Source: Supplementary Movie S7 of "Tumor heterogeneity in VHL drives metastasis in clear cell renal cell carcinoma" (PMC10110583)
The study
The authors delete the tumour suppressor gene VHL in kidney cancer cell lines and study how cells with and without VHL behave alone and together, in culture and in tumours.

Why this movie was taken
It is a 2D scratch assay on a 1:1 mixture of two mouse RENCA (RC) lines. VHL-WT cells carry mStrawberry (red, TRITC channel); VHL-KO cells carry EGFP (green, FITC channel). A near-confluent layer was scratched with a pipette tip to make a gap. Cilengitide, a cyclic peptide that inhibits integrins (cell adhesion receptors), was added at 0 (a), 2 µM (b), 5 µM (c) or 10 µM (d). Top row: both channels merged; bottom row: the TRITC channel only, same fields. Dotted white lines follow the gap edges in the first frame. The methods give a 10× objective and images every 15 min for 20 h for these assays; the frames shown carry no clock or scale bar.

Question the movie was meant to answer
Does inhibiting integrins affect how the cells in the mixture, the VHL-WT cells in particular, move after a scratch, and does the dose matter?

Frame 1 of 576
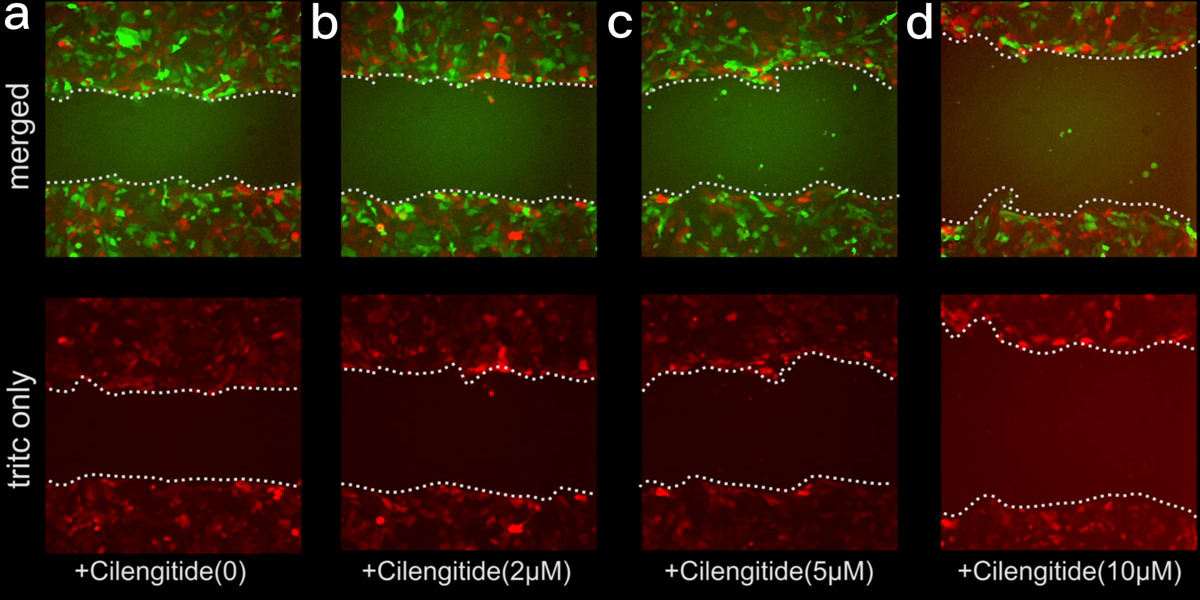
Two kidney carcinoma populations share each layer: VHL-WT cells carrying mStrawberry and VHL-KO cells carrying EGFP. In VHL-WT cells, pVHL normally marks HIF-α for destruction; without it HIF-α persists, which in other renal cancer work alters metabolism, matrix and adhesion. A scratch removes neighbours on one side, and edge cells typically respond by extending lamellipodia into the free space, gripping matrix through integrins and pulling forward. Cilengitide mimics the RGD motif and blocks mainly αvβ3 and αvβ5, receptors for ligands such as vitronectin, so the assay asks how far movement, especially that of VHL-WT cells, depends on those grips. Other integrins, such as collagen-binding β1 types, could still support migration.

At this starting point the cells have not yet invaded. Both genotypes are intermingled up to the wound margins in all four conditions, and the gaps are essentially bare. A few rounded EGFP-positive bodies in the 5 and 10 µM gaps are probably VHL-KO cells or fragments loosened by the scratch, not migrants. At 10 µM, several VHL-WT cells lie lengthwise along one margin, not pointing into the gap. That wound also starts nearly twice as wide as the control, so advance from each edge will be a fairer measure than closure.

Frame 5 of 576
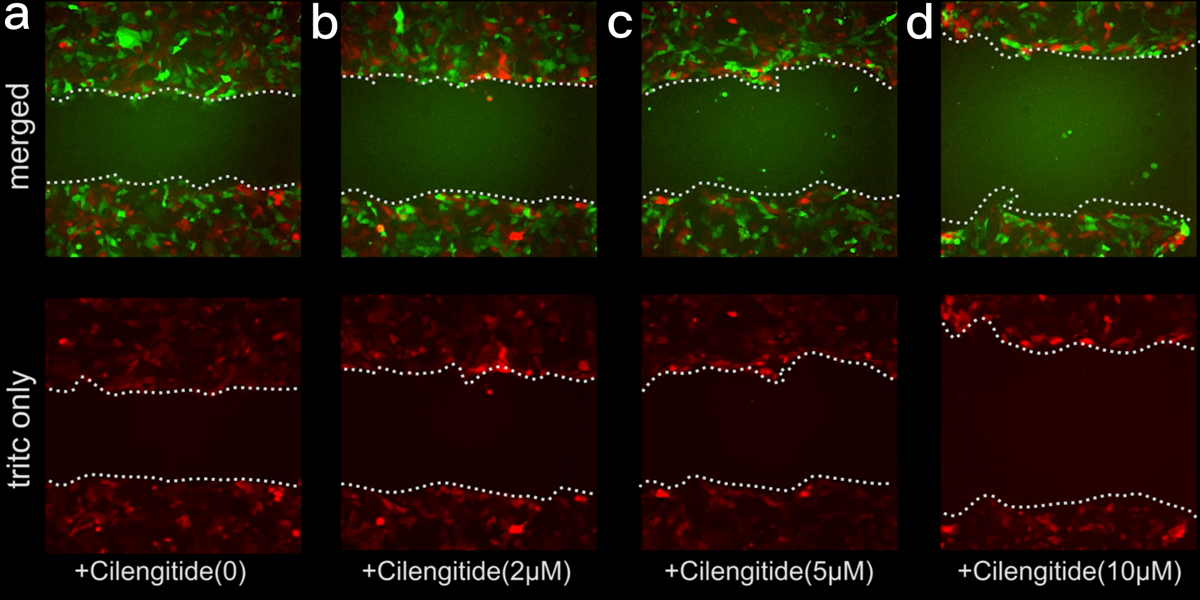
At 10 µM the layer begins to lose its grip almost at once, while cells in the other conditions hold their places. The frames here span one acquisition step, 15 min at the stated rate, so no margin has had time to crawl forward and the absence of advance says nothing yet about integrin dependence.

Under 10 µM cilengitide, VHL-WT and VHL-KO cells rearrange across both sides of the wound: the sheet thins, small openings appear behind the margins, and a bright mixed cluster gathers at one end of the layer. The control, 2 and 5 µM layers barely change. The response involves much of the layer, so it looks more like cells drawing together as matrix anchors fail than like one loose patch settling. In endothelial cells on vitronectin, cilengitide likewise detaches cells that are already attached [PMC2636874]. Damage from the scratch could add to it. The fall in TRITC haze in that field also affects the cell-free gap, so it does not report mStrawberry loss.

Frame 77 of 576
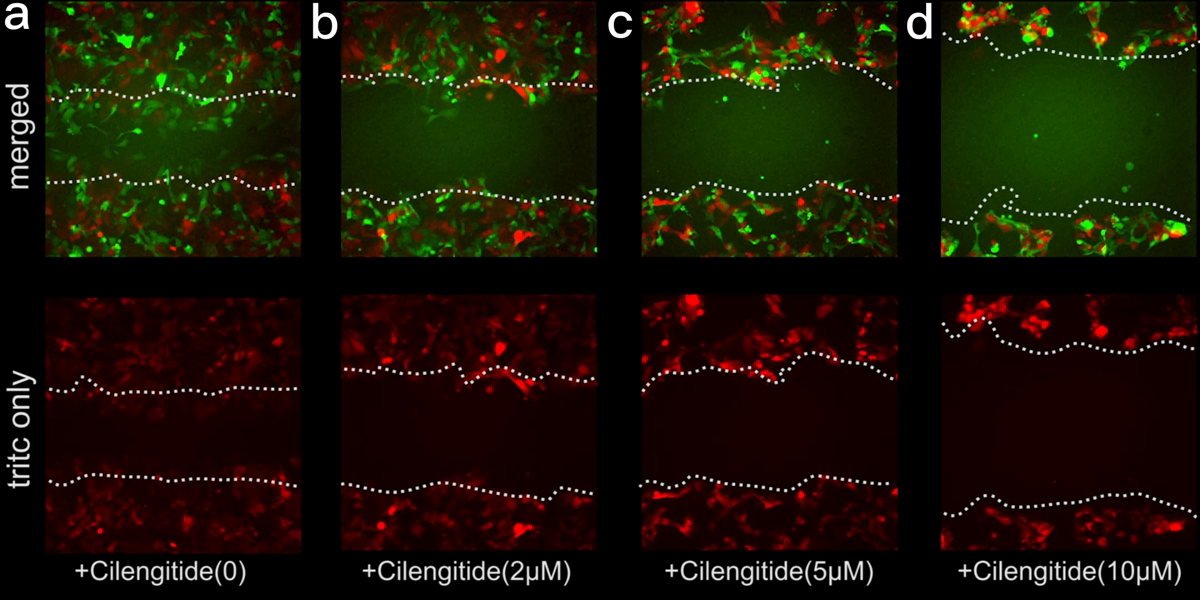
Untreated cells have begun to invade the wound, while the higher cilengitide doses pull the layer apart. In the control, VHL-KO cells stream from both margins, many as separate cells, and already occupy much of the gap. A dim but broad VHL-WT front has also crossed both lines, up to about a quarter of the gap's width on each side, with the foremost VHL-KO cells ahead of it. At 2 µM the layer stays largely intact and advance is modest, with some VHL-KO cells and a small VHL-WT group past one margin.

At 5 µM the sheet opens into holes and strands with little advance. At 10 µM the retraction that started first goes furthest: both genotypes gather into compact clumps joined by thin cords, and much of each margin falls behind its starting line. Probably, with αv integrins blocked, actomyosin tension and cell–cell adhesion outpull the matrix anchors. Both genotypes share the clumps, so the loss is not confined to VHL-WT cells. Their brighter mStrawberry probably reflects rounding and piling, not expression. Toxicity is not excluded.

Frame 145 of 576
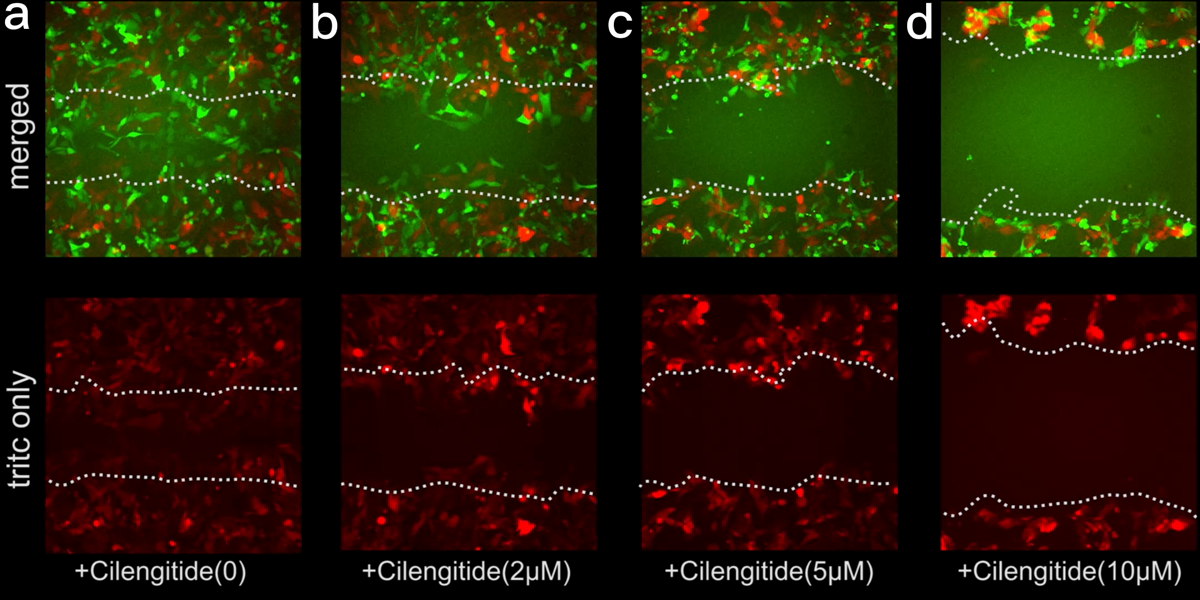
Untreated cells of both genotypes are close to bridging the wound: elongated VHL-KO cells occupy its middle, and the dim VHL-WT fronts follow closely, leaving only a narrow strip poor in VHL-WT cells. At 2 µM, invasion has been slowed but not stopped. VHL-KO cells now cross both margins, and one mixed group pushes out as a column, with bright VHL-WT cells beside and behind a broadly spread VHL-KO cell. VHL-KO cells may be opening a path or pulling on attached VHL-WT neighbours, but past the opposite margin dim VHL-WT cells also spread into the gap, so advance is not limited to that column.

At 5 µM, the layer is partly re-spreading: cells refill many of its holes, yet its edges hardly advance. At 10 µM, the clumps beside one margin persist, but along the other, mainly VHL-KO cells flatten and extend back toward the starting line. This recovery argues against wholesale killing. Probably unblocked integrins, such as β1 types, or newly secreted matrix restore enough grip for spreading before effective migration; declining drug activity is another possibility.

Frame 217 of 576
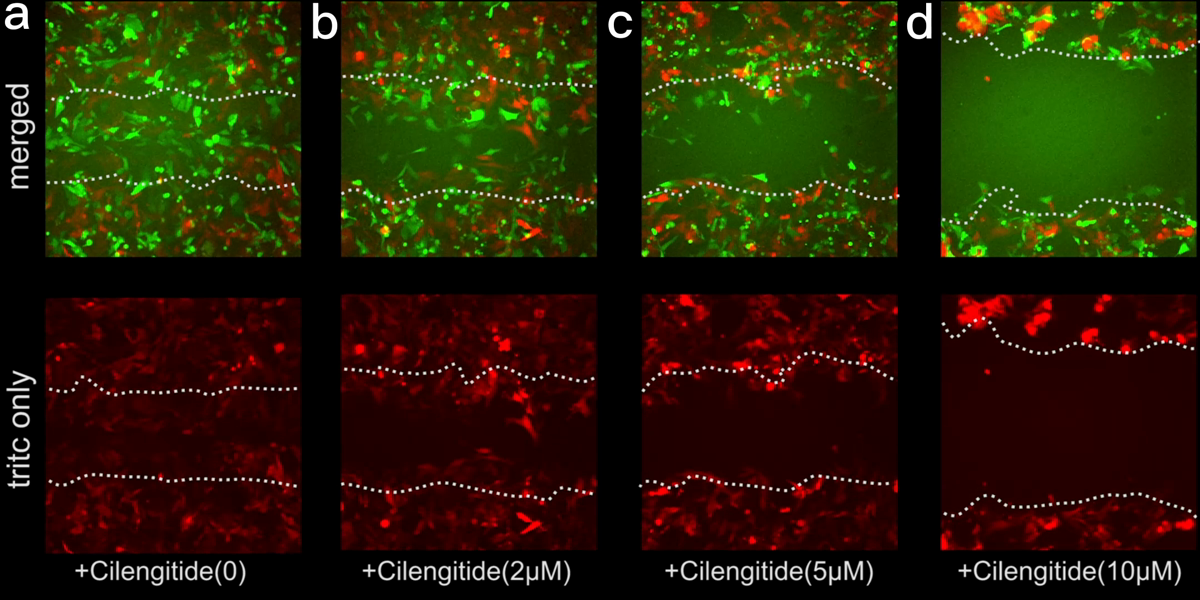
Untreated VHL-KO cells have now bridged the wound, and the dim VHL-WT fronts from its two sides almost meet in the middle. At 2 µM, VHL-KO cells keep entering from both margins. In the mixed column, VHL-WT cells have stretched into spindles and reached its advancing end, and a dim band of elongated VHL-WT cells lies past the opposite margin. Partial αv blockade therefore slows but does not stop VHL-WT crawling, and their leading position weakens the idea that they only follow or are towed by VHL-KO cells.

At 5 µM invasion is restarting unevenly: scattered VHL-KO cells and some VHL-WT cells cross one margin, while the other has moved little. One VHL-KO cell spread in the gap is probably a loose body that reattached.

At 10 µM cells of both genotypes flatten along one margin, and some VHL-KO cells reach or pass the line. On the other side the clumps persist and one VHL-WT cord breaks, suggesting tension still exceeds grip. A rounded mStrawberry-positive body that settles in the gap is probably a detached cell or fragment, not a migrant.

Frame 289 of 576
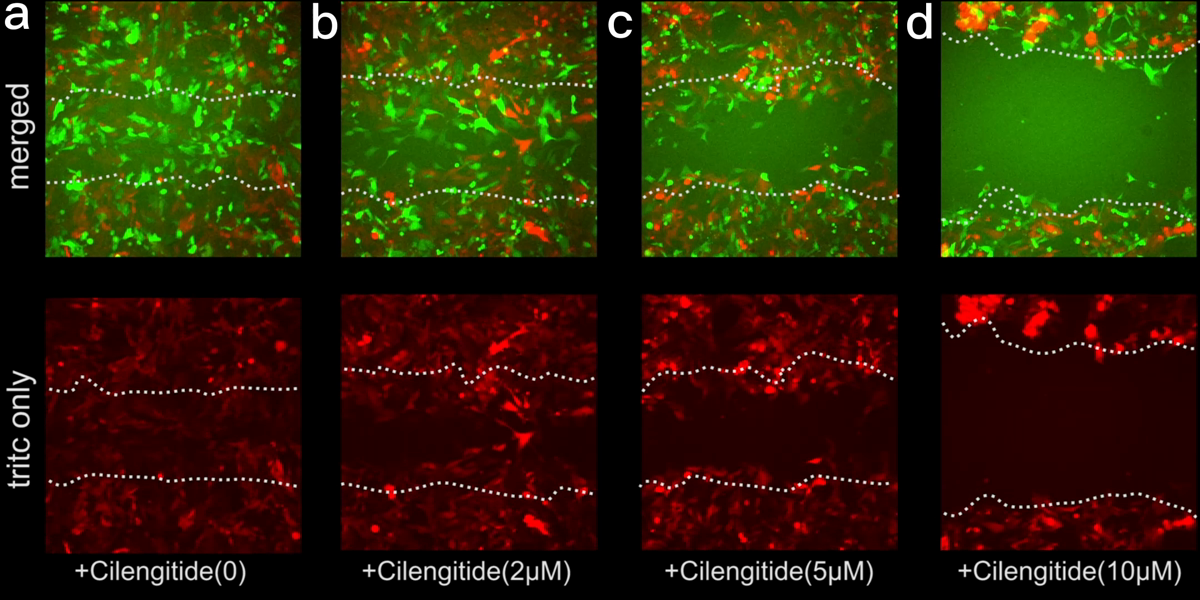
Cells under cilengitide are regaining migration in a dose-dependent order, with VHL-KO cells generally first. At 2 µM, elongated VHL-KO cells carry the front well into the gap, and the leading VHL-WT spindle spreads into a broad, pointed cell near mid-gap with other VHL-WT cells strung behind it. Such spreading needs working adhesions, so those cells probably still grip through unblocked integrins.

At 5 µM the arrest is loosening: a mixed front bulges from one margin, its VHL-WT cells now roughly 40% of the way to the middle, and a few VHL-WT cells cross the other. At 10 µM, VHL-KO cells fan out past one line and individual ones leave the opposite margin, while most VHL-WT cells stay clumped or behind. One VHL-WT cell pushes from a clump just past the line, so the block is not absolute. The mStrawberry-positive body in that gap stayed put, then vanished, fitting weakly held debris or a detached cell.

Untreated cells of both genotypes now share the bridged wound; the VHL-WT cells there are dim but about as widespread as VHL-KO cells.

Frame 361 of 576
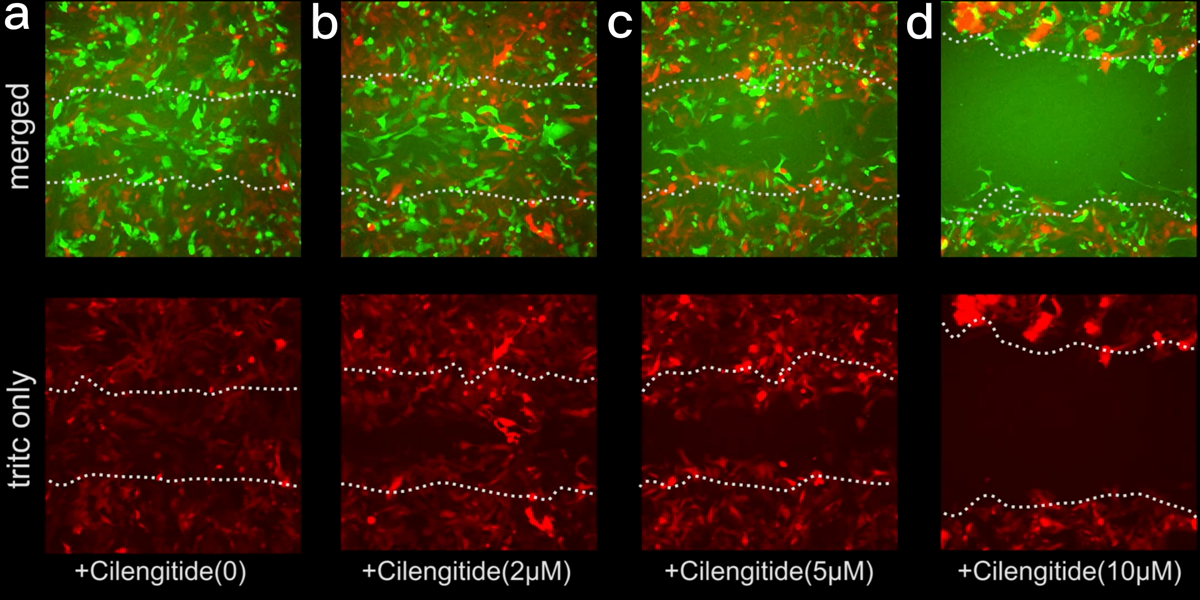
Cells at 2 µM are shifting from invading open space to jostling and, probably, dividing. VHL-KO cells from both margins now cover much of the wound, with stretched cells across its middle, while the leading VHL-WT cell halts near mid-gap. It draws in to a compact, bright body, then its outline becomes irregular beside VHL-KO cells. This order suggests rounding for mitosis; contact with those neighbours or failing adhesion would be alternatives.

At 5 µM recovery continues: VHL-KO cells enter from both sides, and VHL-WT fronts follow about half of the way to the middle on one side and a third on the other. One VHL-WT cell that stretched along the gap edge later draws in beside a VHL-KO cell, so this contact does not lead it into the gap.

At 10 µM spreading is uneven. The VHL-KO fan at one margin contracts toward its line but leaves one cell behind, attached farther into the gap. Beyond the opposite margin a VHL-KO spindle pays out a very long process back toward the layer. The mixed clumps remain compact. Cell tension probably still competes with unstable anchorage. Untreated cells of both genotypes keep the wound bridged.

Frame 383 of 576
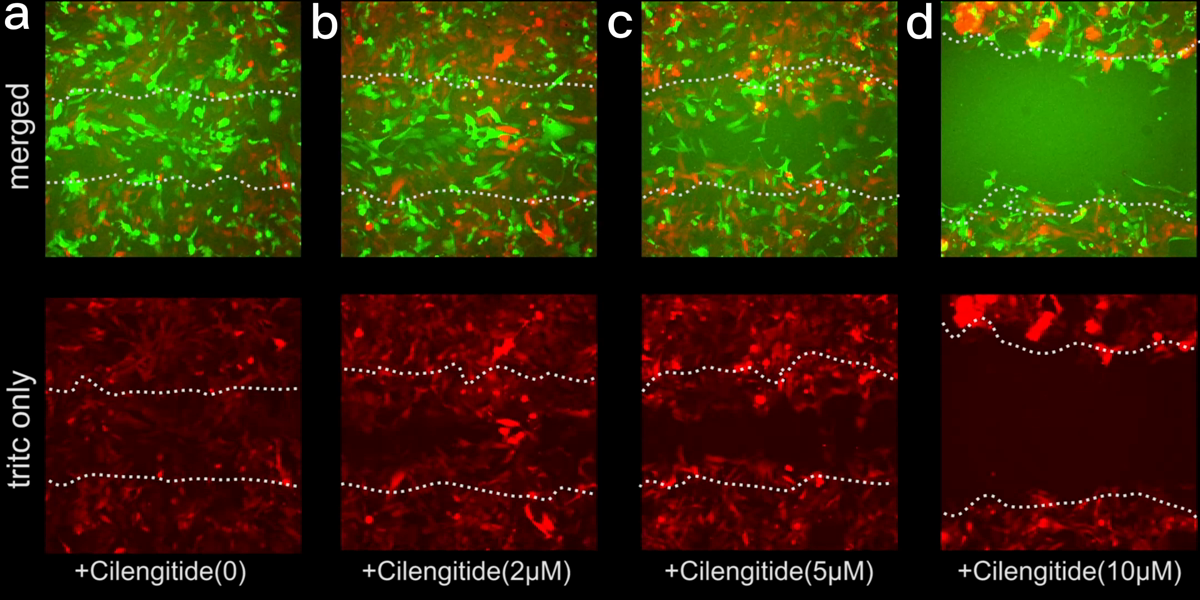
At 2 µM the leading VHL-WT cell near mid-gap has probably divided: its single compact body resolves into two bright, elongated cells of roughly similar size, which spread beside their VHL-KO neighbours. Rounding for division would halt crawling by itself, so the stall need not mean that grip failed or that contact blocked the cell. A VHL-KO cell lying across it makes the split hard to follow, so division is likely but not certain. The renewed spreading shows that these cells can still form adhesions.

At 10 µM, the very long VHL-KO spindle beyond one margin shortens: the far end of its process draws in and the body slides along the process, partly back toward the layer. The anchored end therefore bears traction, but the pull does not carry the cell into the gap. The VHL-WT clumps opposite stay put.

At 5 µM, scattered VHL-KO cells and the VHL-WT fronts move slightly farther in; untreated cells only rearrange within the bridged wound.

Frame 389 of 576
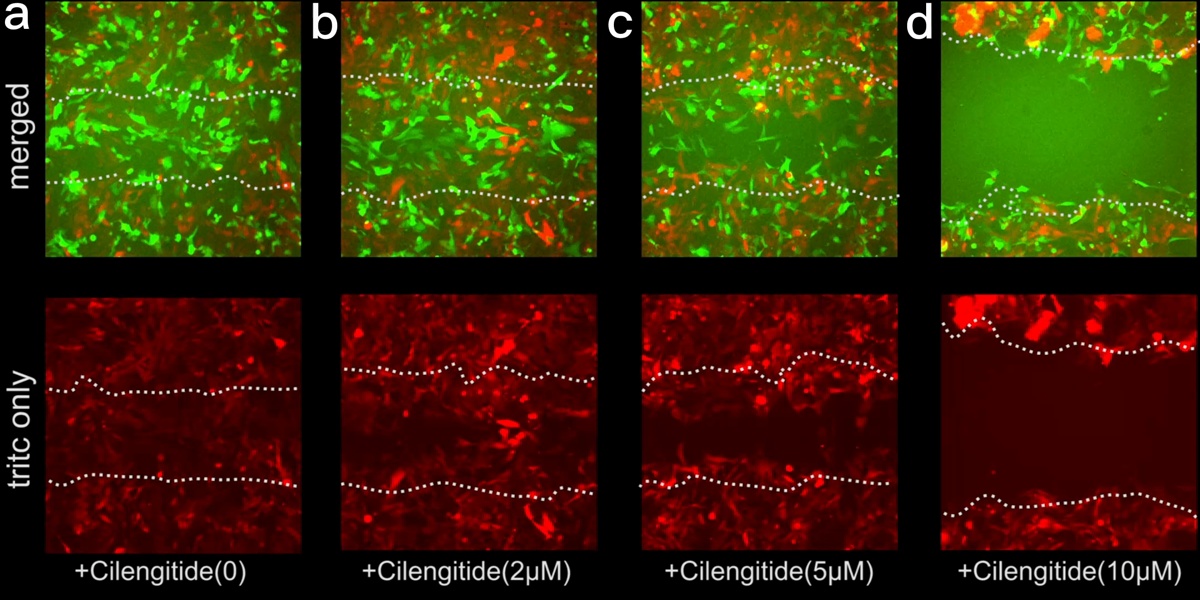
The cells make only small shape changes over this interval, and no margin measurably advances in any condition. Only two acquisition steps separate these views, half an hour at the stated 15 min rate, too short to tell a migration block from slow crawling.

At 10 µM, the long VHL-KO spindle beyond one margin continues to shorten slightly, its thin extension toward the layer becoming less evident while its body stays near the same place. Probably the far end is losing grip and actomyosin draws it in, although a process thinning below detection would look similar. The VHL-WT clumps opposite hold their shape and position. The signal rise and fall there also fills the cell-free gap, so it does not report mStrawberry or EGFP expression.

At 2 µM, the VHL-WT group near mid-gap adjusts its outlines slightly beside its VHL-KO neighbours without moving forward. Untreated and 5 µM cells show no clear change.

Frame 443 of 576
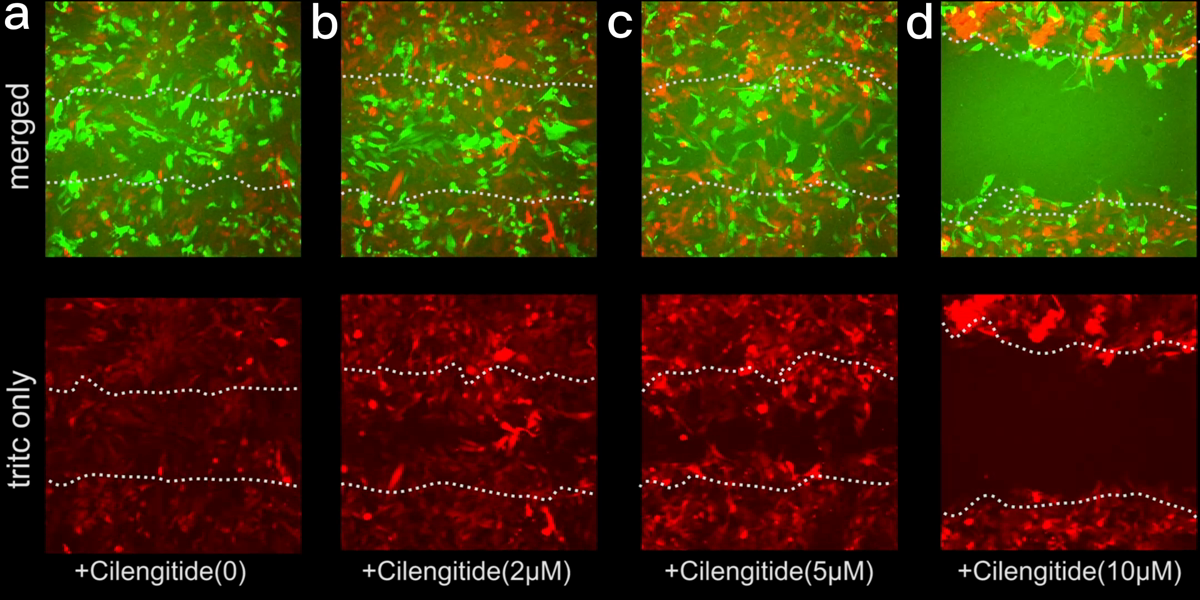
At 5 µM, both genotypes are now closing the wound. Elongated and branched VHL-KO cells lie across its middle, while VHL-WT fronts reach most of the way to the middle on one side and about half on the other. The delay seen earlier therefore looks like slowed invasion more than a lasting block, probably supported by integrins that cilengitide does not inhibit. Division adds cells to this front: beyond one margin a spread VHL-WT cell rounds up and splits into two daughters that flatten again. Filling of the gap is therefore not migration alone.

At 2 µM, the VHL-WT group near mid-gap keeps remodelling without clear advance. Its separate, thick outlines give way to a branched cluster with arms pointing several ways among VHL-KO neighbours. The cells can still protrude, so competing protrusions or contacts, rather than complete loss of grip, probably keep them from moving on.

At 10 µM, VHL-KO cells extend slender processes past one margin, but no sustained front follows. The VHL-WT clumps there shift shape and one draws in a thin process, still anchored near the same sites, consistent with tension outweighing effective traction. Untreated cells merely rearrange within the bridged wound.

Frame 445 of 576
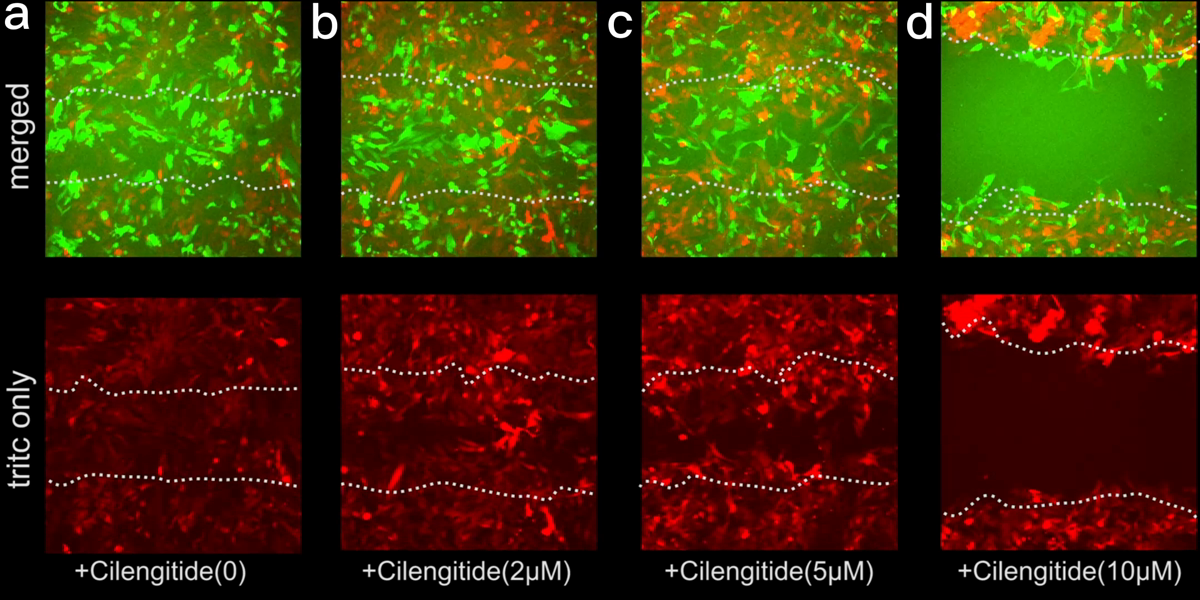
The cells make at most small shape adjustments over this interval, and no margin advances in any condition. These views are a single acquisition step apart, 15 min at the stated rate, so the stillness says nothing new about integrin dependence.

At 10 µM, VHL-KO cells keep their slender processes extended past one margin, and the mixed clumps, with their bright VHL-WT cells, hold their places. These anchorages therefore persist from one view to the next, but whether they can support traction cannot be judged here. The EGFP-channel rise there also fills the cell-free gap, so it reports background, not VHL-KO expression or spreading.

At 2 µM, the branched VHL-WT cluster near mid-gap slightly adjusts its arms without moving forward, in keeping with its stall. At 5 µM and in the control, cells essentially hold position.

